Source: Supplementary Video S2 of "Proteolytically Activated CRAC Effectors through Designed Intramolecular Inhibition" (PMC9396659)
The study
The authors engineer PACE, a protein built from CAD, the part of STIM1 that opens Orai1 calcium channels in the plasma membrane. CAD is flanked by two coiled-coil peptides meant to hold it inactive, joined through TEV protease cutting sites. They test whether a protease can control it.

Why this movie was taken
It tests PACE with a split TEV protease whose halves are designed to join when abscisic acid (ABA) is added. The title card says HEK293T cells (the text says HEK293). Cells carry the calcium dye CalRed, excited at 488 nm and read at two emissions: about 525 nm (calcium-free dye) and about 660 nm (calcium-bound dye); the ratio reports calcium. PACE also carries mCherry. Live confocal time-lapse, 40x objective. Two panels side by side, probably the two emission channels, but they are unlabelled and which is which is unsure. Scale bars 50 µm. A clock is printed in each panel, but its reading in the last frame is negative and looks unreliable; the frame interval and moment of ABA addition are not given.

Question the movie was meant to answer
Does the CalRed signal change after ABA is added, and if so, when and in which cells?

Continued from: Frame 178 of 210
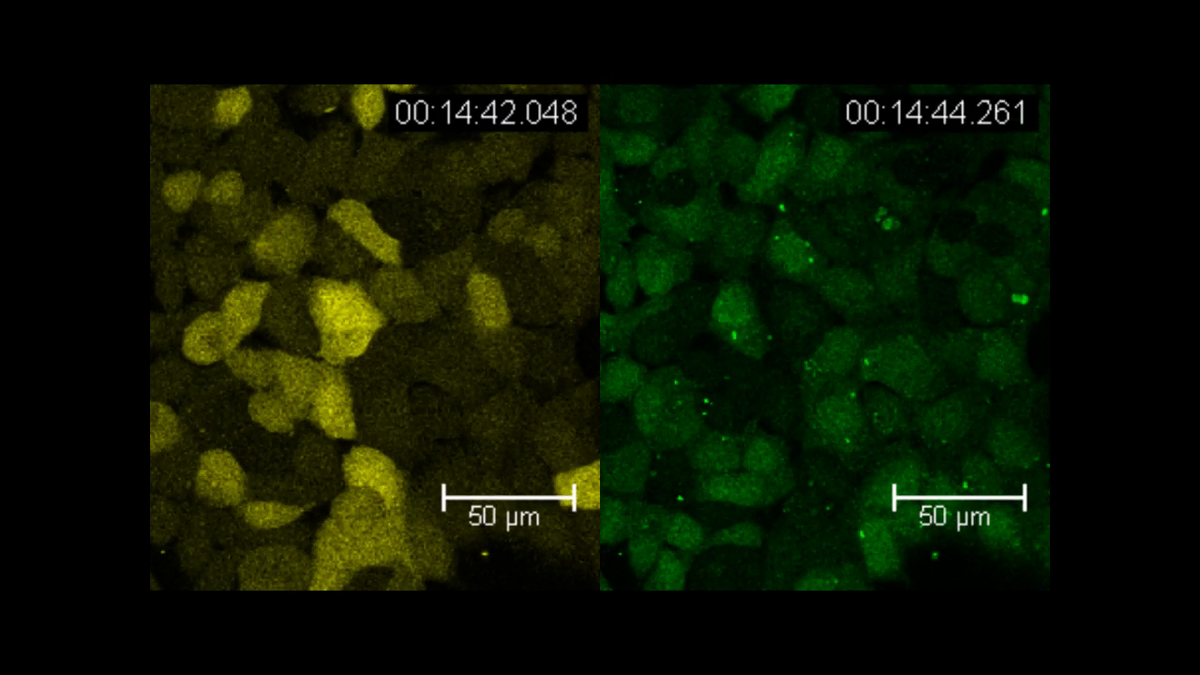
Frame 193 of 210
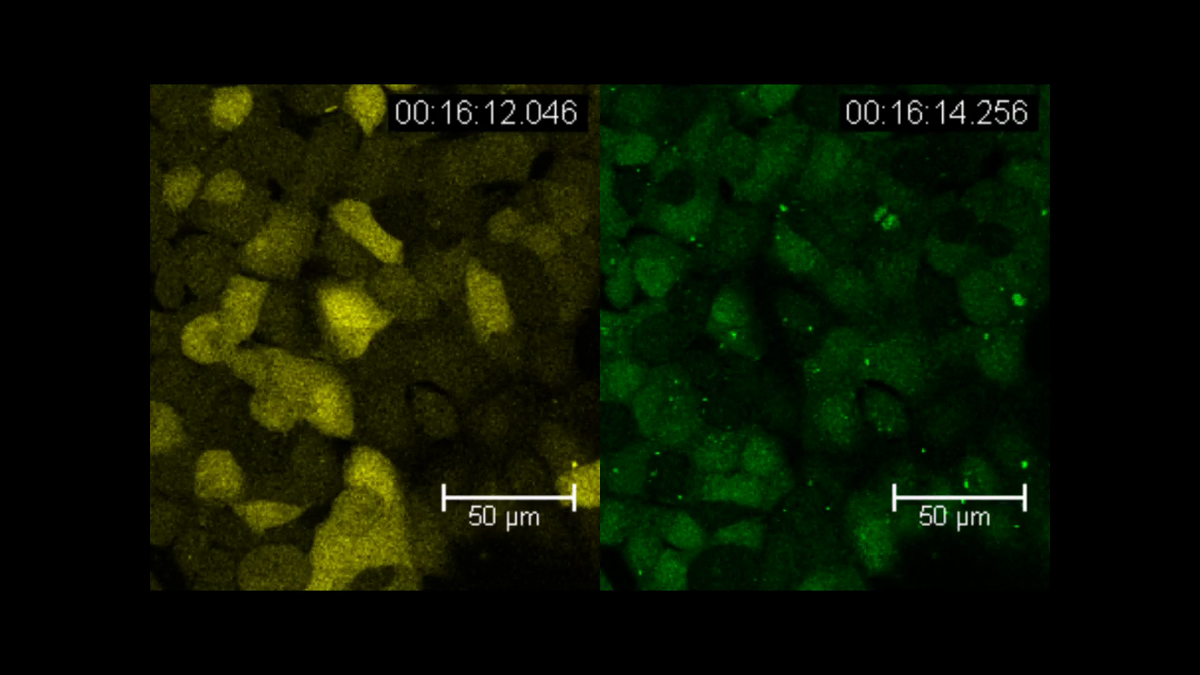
Most responding HEK293T cells now hold their calcium, while the latest ones still edge upward to 16:12. The broad cell beneath the lowest standout gains another fifth of calcium-bound CalRed as its calcium-free CalRed slips, and the elongated cell creeps up too. The narrow cell levels off at one of the highest ratios in the field. Entry through Orai1 and extrusion are therefore close to balance in most, unless the dye is already near saturation and hides further change. Constant mCherry cannot account for cells that reached this state by losing calcium-free signal.

The cell just right of the broad standout gives back about a tenth of its signal in both channels, so its ratio is unchanged; this is fading or focus, not calcium clearance. The dim cell left of the broad standout, and others in the middle and lower right, lose much of their signal in both channels, which also points to cells leaving the optical section, detaching or losing dye.

The broad standout's profile tapers, a dark gap appears in the broad cell beneath the lowest standout, and the crescent around one small dim cell widens. These are probably mostly focus drift, although slight rounding or retraction is possible.

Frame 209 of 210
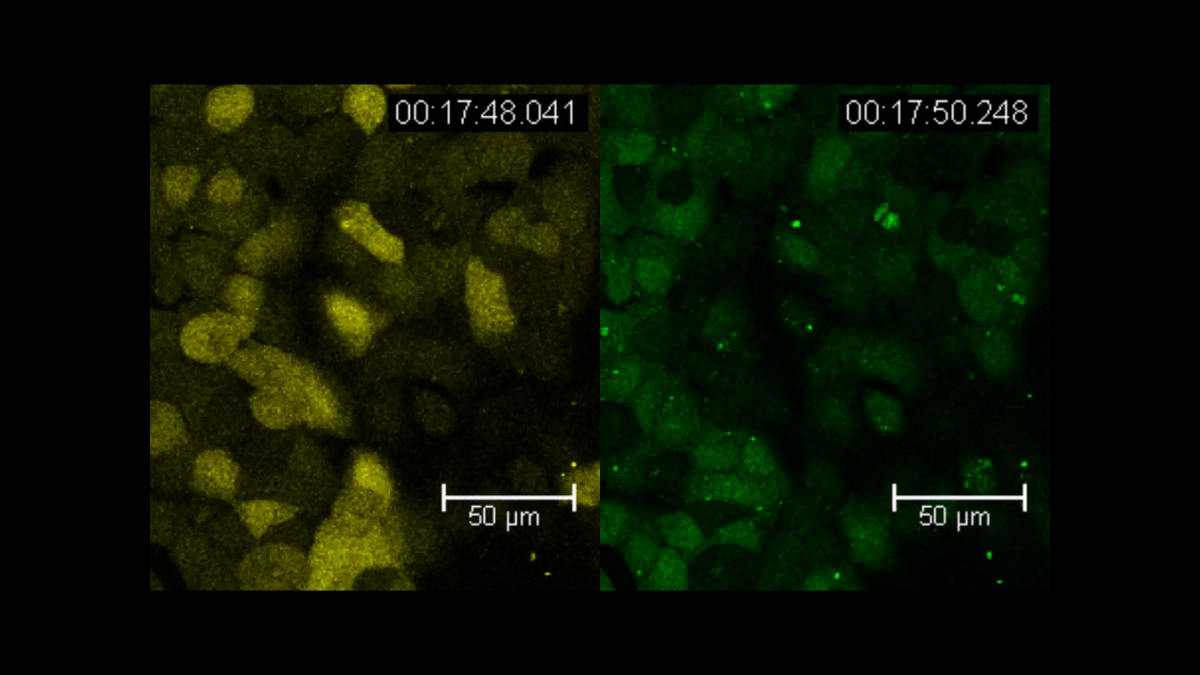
The HEK293T cells end with calcium still high in the responders, and the late dimming is not calcium clearance. The broad standout shrinks and blurs at its edges, and the cell at the top of the left-hand group contracts to a small profile, mostly between 17:30 and 17:48. If PMCA and SERCA were clearing calcium, calcium-free CalRed should recover as the calcium-bound signal falls; in neither cell does it, and the ratio slips only modestly. The cell at the lower right margin fades in both channels at an unchanged ratio, and dim neighbours, including the upper cell that spiked earlier, fade too. The optical section is probably leaving these cells, though rounding, detachment or dye loss could contribute. The elongated and narrow cells stay bright and sharp, and the broad cell beneath the lowest standout still rises.

Focus can thus change brightness a great deal, but it moves both channels the same way. The slow loading since about 4:30 moved them in opposite directions in many cells, so it stands as a calcium rise, as do the spikes near 4:00 to 5:20. The link to ABA remains unproven without a marked addition time and an untreated control.

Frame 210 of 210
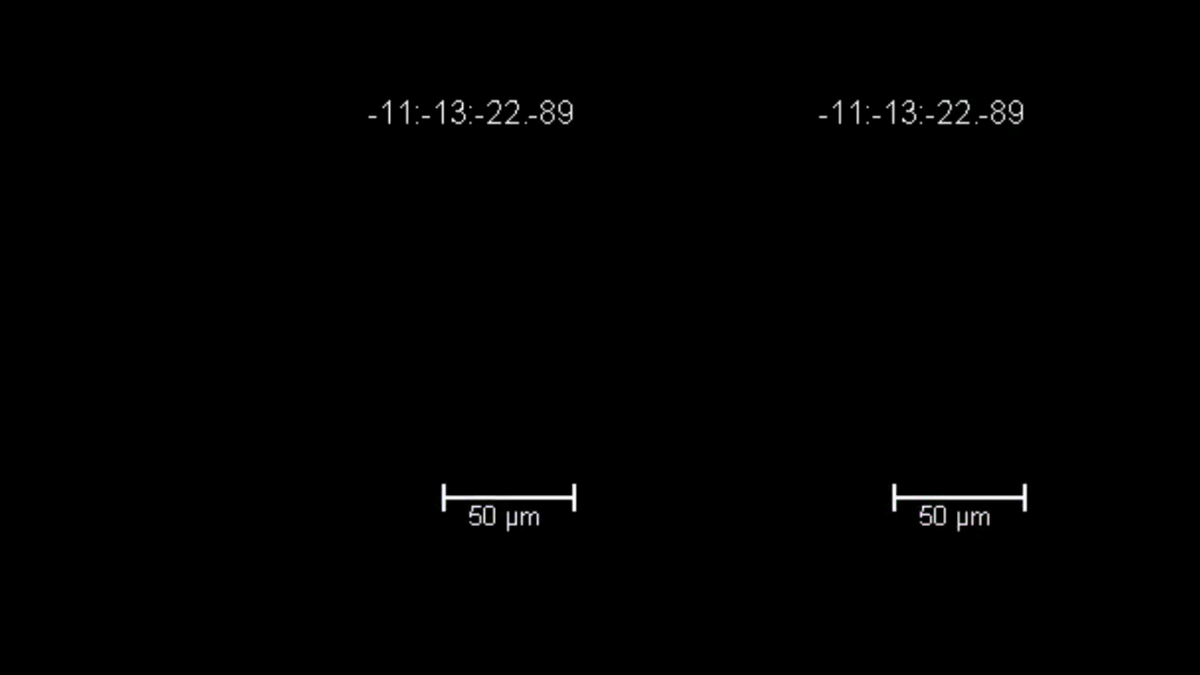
The HEK293T cells have no readable state here, so nothing can be said about their calcium after 17:48. Cytosolic dye, dye trapped in vesicles, PACE mCherry and the faint background all vanish at once from both channels, and the clock turns negative. Cell death or calcium clearance would not do this: pumps would restore calcium-free CalRed, and lysed cells would leave debris and trapped dye. This is almost certainly an empty frame at the end of the file; the companion rapamycin recording ends the same way.

The movie's answer therefore rests on the earlier frames. At least seven cells raised calcium briefly between about 4:00 and 5:20 and then cleared it, more like ER release than lasting Orai1 entry. The standout cells, probably the PACE expressers, first lost calcium until about 4:00, then loaded it slowly from about 4:30 and held it, with late cells joining after 11:00. Calcium-bound CalRed rose while calcium-free CalRed fell in most of them, as freed CAD opening Orai1 would predict and constant mCherry would not. Most neighbours stayed at rest. Linking this to ABA would still need its addition time and an untreated control.

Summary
PACE should turn protease activity into calcium entry: ABA joins the split TEV halves, the protease cuts the clamp, and freed CAD opens Orai1, while PMCA and SERCA pump calcium back out. At the start a minority of HEK293T cells, probably the PACE expressers, already stood out in the calcium-bound channel, through raised calcium, mCherry or both. Several drifted upward until about 1:40 to 2:00, across a disturbance at 1:18 to 1:24 that was probably ABA addition. Their calcium then fell to a low at about 3:36 to 4:12. Between about 4:00 and 5:20 at least seven cells that had not stood out gave brief, sharp rises, with calcium-bound CalRed up and calcium-free CalRed down; nearly all were over by 6:30. These look more like ER release than lasting Orai1 entry. From about 4:30 the standout cells loaded calcium slowly and kept it. Half of the rise was reached near 6:00 in the earliest, 8:48 in the broad standout and 11:00 to 13:30 in the elongated, narrow and lowest broad cells. Their calcium-free signal fell by 30 to 60% while dim neighbours lost about 20% or less up to 12:00, so this was calcium and not only focus or mCherry. Late dimming near 17:48 was probably loss of focus, and the last frame is empty.

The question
Yes, CalRed changes, and in two ways. Brief spikes occur at about 4:00 to 5:20 (frames 71 to 84) in scattered non-standout cells. A slow, sustained rise starts at about 4:30 and spreads unevenly through at least fifteen standout or faintly standout cells, seen by comparing frames 68, 97, 124, 151 and 178. From their low near 3:40 the calcium-bound to calcium-free ratio rises about 2- to 8-fold, sometimes more. Cell area with a high ratio grows from about an eighth at 3:42 to about a third at 14:42. Five cells that were brightest in ratio from the start hardly change, and most dim neighbours never show a sustained rise. If ABA entered at about 1:24, as a matching jolt in the rapamycin recording suggests, the sustained rise began about three minutes later. The place and slow course fit gradual CAD release onto Orai1, but ABA dependence is not proven: the addition is unmarked, there is no untreated control, and some cells' calcium was already shifting beforehand.

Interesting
1. The spikes arose in cells that had not stood out, so they may not need PACE. They came within about a minute of one another, roughly three minutes after the disturbance and just as the standouts turned upward. ATP released by handling could trigger ER release through purinergic receptors. The transients are certain; their cause is a guess. Test vehicle addition, apyrase and calcium-free medium.

2. The standouts began with a raised ratio, drifted, then dipped before the main rise. Split TEV fragments have background activity without inducer (PMC2760398), so some PACE may be cut in advance; the dip could be a passing effect of adding fluid. The dip is clear in both channels, its cause unknown. Compare PACE alone, uncleavable PACE and an Orai1 blocker, measuring mCherry separately with 561 nm excitation.

3. Half-rise times spread over more than seven minutes, yet many cells ended near the same high ratio that the brightest ones had from the start. Doses of protease and PACE could set the delay while dye saturation sets the ceiling. Confidence is moderate for the timing and low for the cause. Tag each component, relate expression to onset, and use a lower-affinity calcium dye.

